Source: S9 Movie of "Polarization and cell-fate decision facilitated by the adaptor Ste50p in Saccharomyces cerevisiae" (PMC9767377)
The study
The authors use single-cell time-lapse microscopy of Saccharomyces cerevisiae to follow where the pheromone-signalling adaptor Ste50p is, and how much of it there is, while cells respond to mating pheromone. Pheromone can make cells arrest in G1 and grow a mating projection, called a shmoo.

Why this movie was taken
It is one of three movies (S7 to S9) used to compare Ste50p-GFP distribution with cell shape in individual cells. The cells carry GFP-tagged Ste50p; the strain described in the paper is ste50Δ bar1Δ with STE50-GFP on a low-copy centromere plasmid under its natural promoter. They were treated with 2 µM α-factor, with no mating partner. The same field appears twice, judging by appearance since the panels are unlabelled: left, GFP fluorescence in grey (brighter means more Ste50p-GFP); right, DIC, showing cell outlines. The paper describes time-lapse imaging at 10 min intervals, but the interval for this file is not confirmed. No clock or scale bar is printed in the frames.

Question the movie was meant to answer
Where is Ste50p-GFP in the cell over time under pheromone, and how does its distribution relate to changes in cell shape, if at all?

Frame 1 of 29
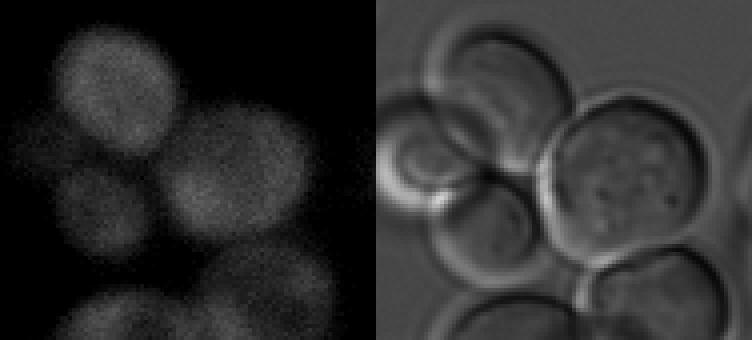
These budding yeast cells are at the start of the recording, still round to oval, with no mating projection in DIC. From other work, α-factor binds the receptor Ste2p and frees Gβγ, which brings the scaffold Ste5p and the kinase Ste20p together at the membrane. Ste20p activates the MAPKKK Ste11p, and Ste50p, bound to Ste11p, helps tether it near Cdc42p and the membrane. The cascade ends in Fus3p and Kss1p, which drive mating genes, G1 arrest and polarised growth. Without the Bar1p protease these cells cannot degrade α-factor efficiently, and with no partner they have no localised pheromone source to aim at. The movie asks whether Ste50p gathers where the cell reshapes itself.

For now Ste50p-GFP is mostly spread through the cytoplasm, with no distinct rim at the cell surface. The upper cell is brightest and nearly even. The large central cell is dimmer, with a broad, soft enrichment on the side facing its smaller neighbour; this could be early polarisation, but also cytoplasm displaced by a vacuole, the probable cause of the darker interiors. Levels differ between cells, and the leftmost is almost dark, perhaps reflecting variable plasmid copy number or loss, though it may also lie partly out of focus.

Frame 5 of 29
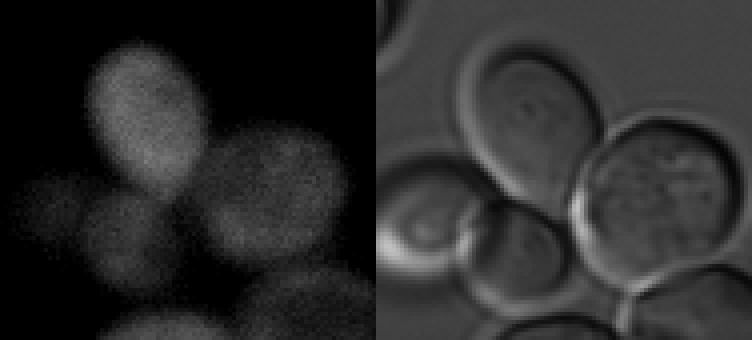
The upper cell has probably begun polarised growth: its rounded oval has become egg-shaped, narrowing toward the junction of its small and large neighbours. Under pheromone, Gβγ recruits Far1p–Cdc24p to activate Cdc42p, which directs actin cables and secretion to one patch of cortex. Some of the lengthening could instead come from the cell tipping into the focal plane, since its overlap with the leftmost cell disappears over the same interval. There is no clear shmoo neck yet.

Ste50p-GFP fills this narrowing end without a distinct cap, so the cell's shape is changing before any obvious Ste50p accumulation. Its signal is stronger than at the start. The early dip affected the large central cell too, so that was probably focus or illumination across the field; the later rise is this cell's own, because the central cell has not risen above its starting level. A darker interior that came and went is probably vacuole or nucleus.

The large central cell stays round and keeps its one-sided Ste50p enrichment, still about a third brighter than the cell average on the side facing the small neighbour. That persistence keeps an early polarity site possible, but no shape change accompanies it and a large organelle displacing cytoplasm would look the same. The small neighbour shows no clear change.

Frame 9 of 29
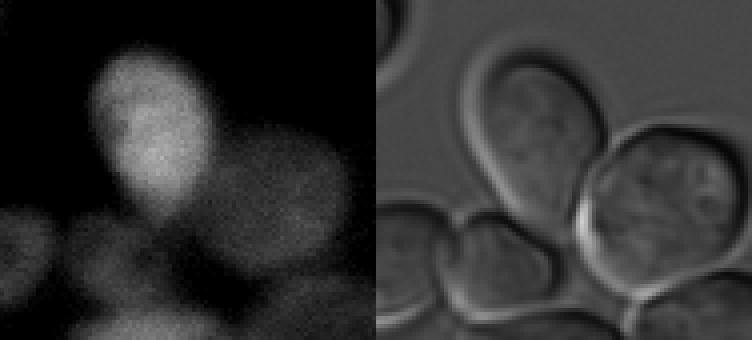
The upper cell is sustaining polarised growth: its egg shape has become a pear, and the tapering end pushes farther between its small and large neighbours. The leftmost cell no longer overlaps this one, yet the taper keeps lengthening, so growth now explains it better than tipping.

Ste50p-GFP has brightened by about half in this cell while the large central cell has stayed level, making a field-wide focus or illumination change unlikely; Ste50p is probably accumulating. It favours the middle and growing half, but the narrow tip itself is not brightest. A dim region shifts position within the blunt rear, probably a mobile vacuole displacing cytoplasm, so this bias need not mean recruitment to the cortex.

The large central cell loses its one-sided enrichment midway through the interval and becomes nearly even without having changed shape there. The patch was therefore a polarity site that never led to growth, or simply displaced cytoplasm.

The small neighbour has shifted away and is flattened beside the growing cell, with a blunter point at its free end; pressure or early polarisation could cause this. The leftmost cell, settling into focus, shows clear Ste50p-GFP, so its earlier darkness was largely focus, not plasmid loss.

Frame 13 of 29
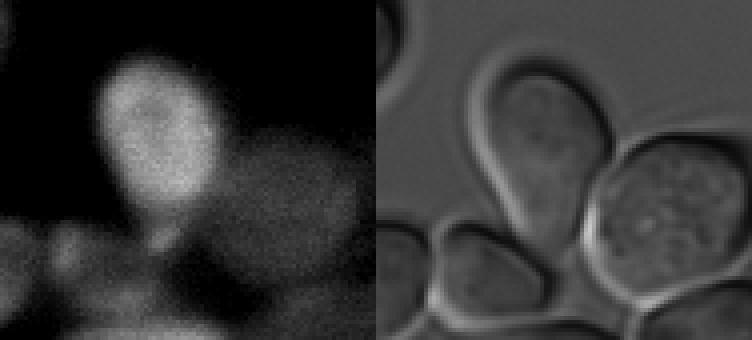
The growing cell now has a distinct pool of Ste50p at its projection tip, the first in this movie. Its narrow end, previously dimming steadily from the body, gained a small Ste50p-GFP patch that persists, separated from the body by a dimmer neck. The taper came first, so visible accumulation follows the shape change here. A thin tip should look fainter than the neck, so its being about a third brighter suggests local enrichment, perhaps Ste50p–Ste11p held near active Cdc42p. An organelle excluding GFP from the neck could also isolate it, and a small refractile body did appear there in DIC as the patch formed. The tip remains dimmer than the body.

Midway, a round vacuole came into view in DIC where Ste50p-GFP was low, and cytoplasm crowded around it. As this faded, the body evened out, supporting displacement for the earlier body bias.

The small neighbour gains a patch at its end beside the leftmost cell, opposite its blunt point: possibly a polarity site, or displaced cytoplasm. The large central cell stays round and dim.

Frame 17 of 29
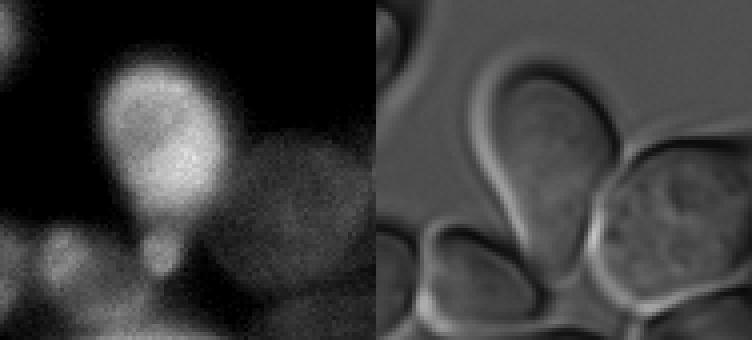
The projection keeps growing, the whole cell lengthening by about a tenth, and its Ste50p pool grows with it. The small tip patch brightens until it is nearly twice as bright as the dim band behind it and approaches the body, then becomes a slightly fainter rounded mass filling most of the tip, as DIC shows the taper lengthening and its end blunting. The tip is far thinner than the body, so passive cytoplasm alone should not look this bright unless the optical section is very thin; local enrichment of Ste50p, perhaps with Ste11p near active Cdc42p, therefore stays likely. The mass fills the tip rather than lining it, so a cytoplasmic pool or a cap blurred at this resolution could both contribute.

DIC shows a smooth taper across the dim band, not a constriction. My "neck" is better read as a zone of low Ste50p, perhaps made by a vacuole or the nucleus, though neither is resolved there now. Companion movies of the same study show other shmoos with a tip pool ahead of a dimmer zone, so the pattern is not peculiar to this cell.

In the body, a dim region reappears and moves through the rear, leaving Ste50p brightest alongside and ahead of it; a mobile vacuole still explains this best.

The small neighbour's patch persists and broadens without an obvious new projection at that end. The large central cell stays dim and shows no projection within view, though its far side is leaving the field.

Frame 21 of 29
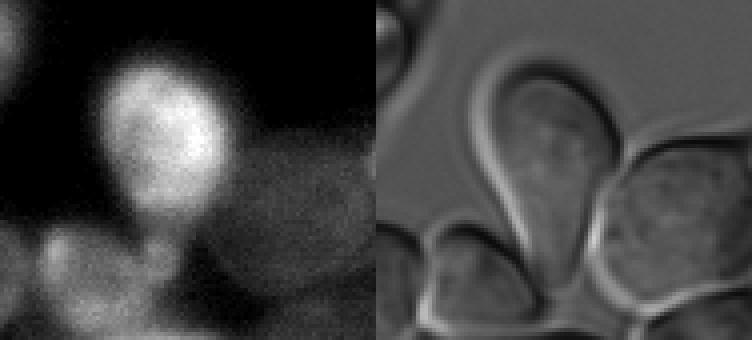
The projecting cell is slowing: it lengthens by only about 4%, less than half of its growth over the previous interval, and its Ste50p tip signal falls behind the body as it does so. The tip pool persists, sharpens for a moment into a brighter spot near the apex, then weakens and grows more diffuse by the end, as the body brightens. A field-wide change is therefore unlikely, but focus at the thin tip could contribute. The cell wall can hold the shape already built, so the retained pear does not show that polarity is still active. Tip Ste50p declining relative to the body as extension slows fits a pool tied to active growth, with dilution of labile cytoplasm in the enlarging tip as an alternative.

Within the body, the brightest Ste50p moves from the blunt rear to the flank facing the large central cell and stays there, as dim regions shift on the opposite side. DIC shows no bulge at that flank, so displacement by vacuoles remains likelier than a second polarity site.

The small neighbour brightens throughout, but the patch at its end beside the leftmost cell remains its brightest region, while its outline becomes slightly more peaked. A polarity site is still possible there; displaced cytoplasm is the alternative. The large central cell remains dim, with part of it now outside the field.

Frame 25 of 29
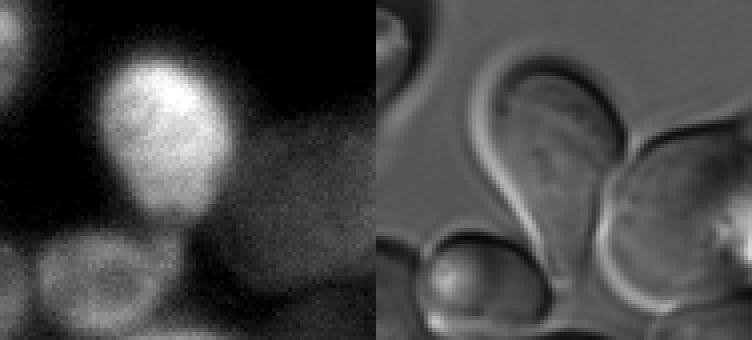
The projecting cell has stopped extending. It holds its pear shape at first, but by the end its tip has narrowed and drawn back slightly, while its Ste50p keeps being rearranged. The brightest region moves from the flank facing the large central cell into the blunt rear, where it briefly concentrates, then spreads back along the rear flank. No bulge forms there, so Ste50p can be densest farthest from the projection, fitting cytoplasm displaced by moving organelles, in the thickest part of the cell, better than recruitment to active Cdc42p.

The tip pool brightens again before fading into a faint, diffuse signal as the tip narrows. Its earlier weakening was therefore not a steady loss; focus or contact with the neighbour could contribute to both changes.

The small neighbour changes from peaked to a smooth oval. The Ste50p patch at its end, present since the tip pool first appeared next door, fades away, and Ste50p forms a ring around a dim centre. A vacuole or the nucleus probably excludes it there, so the ring need not mean membrane recruitment. DIC also shows a refractile rounded body, but it lies nearer the leftmost cell than the dim centre does and may be a different structure. Losing both peak and patch weakens my early-polarisation reading.

The large central cell stays dim, but a highly refractile region appears at its far side, from a swollen vacuole or an overlapping cell.

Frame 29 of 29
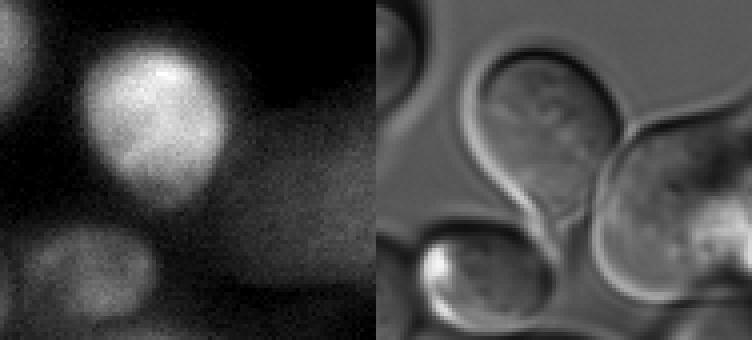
The projecting cell loses the narrow end of its shmoo as a Ste50p-containing compartment. The faint tip pool disappears, and in DIC the taper thins step by step to a pointed strand. The Ste50p signal next fades from the adjoining end of the body as a thin line appears across the taper, and the body becomes rounder, about 7% shorter and 8% wider. Cytoplasm has probably withdrawn from the tip, leaving an emptied or collapsed wall, or new wall, behind it. Tilting of the projection out of focus could mimic part of this, but the strand's outline stays fairly sharp, which argues against tilt alone. The body stays bright, so the cell has not lysed.

Ste50p remains densest toward the blunt rear, with shifting dim patches still best explained by organelles. Across the movie, then, visible tip enrichment followed the first shape change, was strongest while the projection was extending, and faded after extension stopped, without forming a stable cortical cap.

The small neighbour dims and its Ste50p ring breaks into an uneven distribution, further weakening any case for membrane recruitment; a moving vacuole or focus probably contributes. The large central cell stays dim without a projection in the part still in view, while its refractile region spreads inward, unexplained.

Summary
Pheromone signalling activates Cdc42p, which focuses growth at one patch of cortex. From other work, Ste50p binds active Cdc42p and is tightly bound to Ste11p (PMC8533825), feeding the Fus3p/Kss1p cascade. Without Bar1p, α-factor should persist.

If frames are 10 min apart (unconfirmed), the movie lasts about 280 min. The upper cell starts as an oval with nearly even Ste50p (frame 1). It is egg-shaped by frame 5 (about 40 min) and pear-shaped and brighter by frame 9 (80 min), while the large central cell stays round and dim and loses an early one-sided patch around frame 7. A tip pool of Ste50p appears at frame 12 (110 min), beyond a dim band, is strongest relative to the body at frame 16 (150 min) and fills the tip by frame 17. Extension slows by frame 21 (200 min) and stops by frames 23 to 24. The pool weakens, briefly recovers and fades by frame 25 (240 min), when the tip also starts to narrow. By frame 29 (280 min) the tip is a thin strand without Ste50p and the body is rounder, with a thin line across the taper. Ste50p shifts around the body throughout, probably as vacuoles displace cytoplasm.

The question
The movie answers partly. Ste50p-GFP is mainly cytoplasmic, with no stable cortical cap at any stage. In the one clearly projecting cell, tapering (frames 5 and 9) precedes the visible tip pool, so visible enrichment did not mark the site in advance. Once formed, the pool tracks growth: tip signal reaches about 85% of body brightness in a much thinner tip while the projection extends, then falls to under 60% by frame 22 as extension stalls. This suggests an association with the growing shmoo that ends as the shmoo matures, the pattern the authors' titles give for companion movies S7 and S8. Retained shape after frame 21 is not evidence of continuing polarity, since wall already built can hold it. Dim interiors and bright flanks in the body relate to organelles rather than to shape. A weak membrane pool could be hidden by cytoplasmic signal, and one focal plane, one responder and no membrane or volume marker prevent a firm conclusion about recruitment.

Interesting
First, the spent projection appears to be abandoned. The tip empties and thins to a strand while the body rounds up, and a line crosses the taper (frames 25 to 29). Cytoplasm may have withdrawn, with or without new wall behind it. The earlier dim band lies near that line, but companion shmoos also have a dim zone behind the tip pool, so it need not be an early septum. Confidence is moderate in withdrawal, low in a septum. In other work, wild-type cells make a second projection after about 4 h of α-factor (PMC8824340); none is seen here. Calcofluor staining, a membrane marker, z-stacks and longer imaging would test this.

Second, the projecting cell's Ste50p signal rises about threefold on the display scale while the large central cell remains dim, with no projection within view, though part of it leaves the field. Higher Ste50p may favour projection, or the response may raise Ste50p. Confidence is moderate in the difference, low in cause. Titrated STE50 expression with a pathway reporter, plus an integrated copy to limit plasmid variation, would separate these.

Third, Ste50p's bright regions move within the projecting cell's body, and a ring forms in the small neighbour (frame 25) after a long-lived patch at its end (frames 12 to 24) fades. Moving vacuoles would explain the shifting regions and the ring, with moderate confidence; the patch could instead have been a polarity site that failed. Imaging Ste50p alongside inert cytosolic RFP and a vacuole marker would test it; matching RFP patterns would indicate displacement.

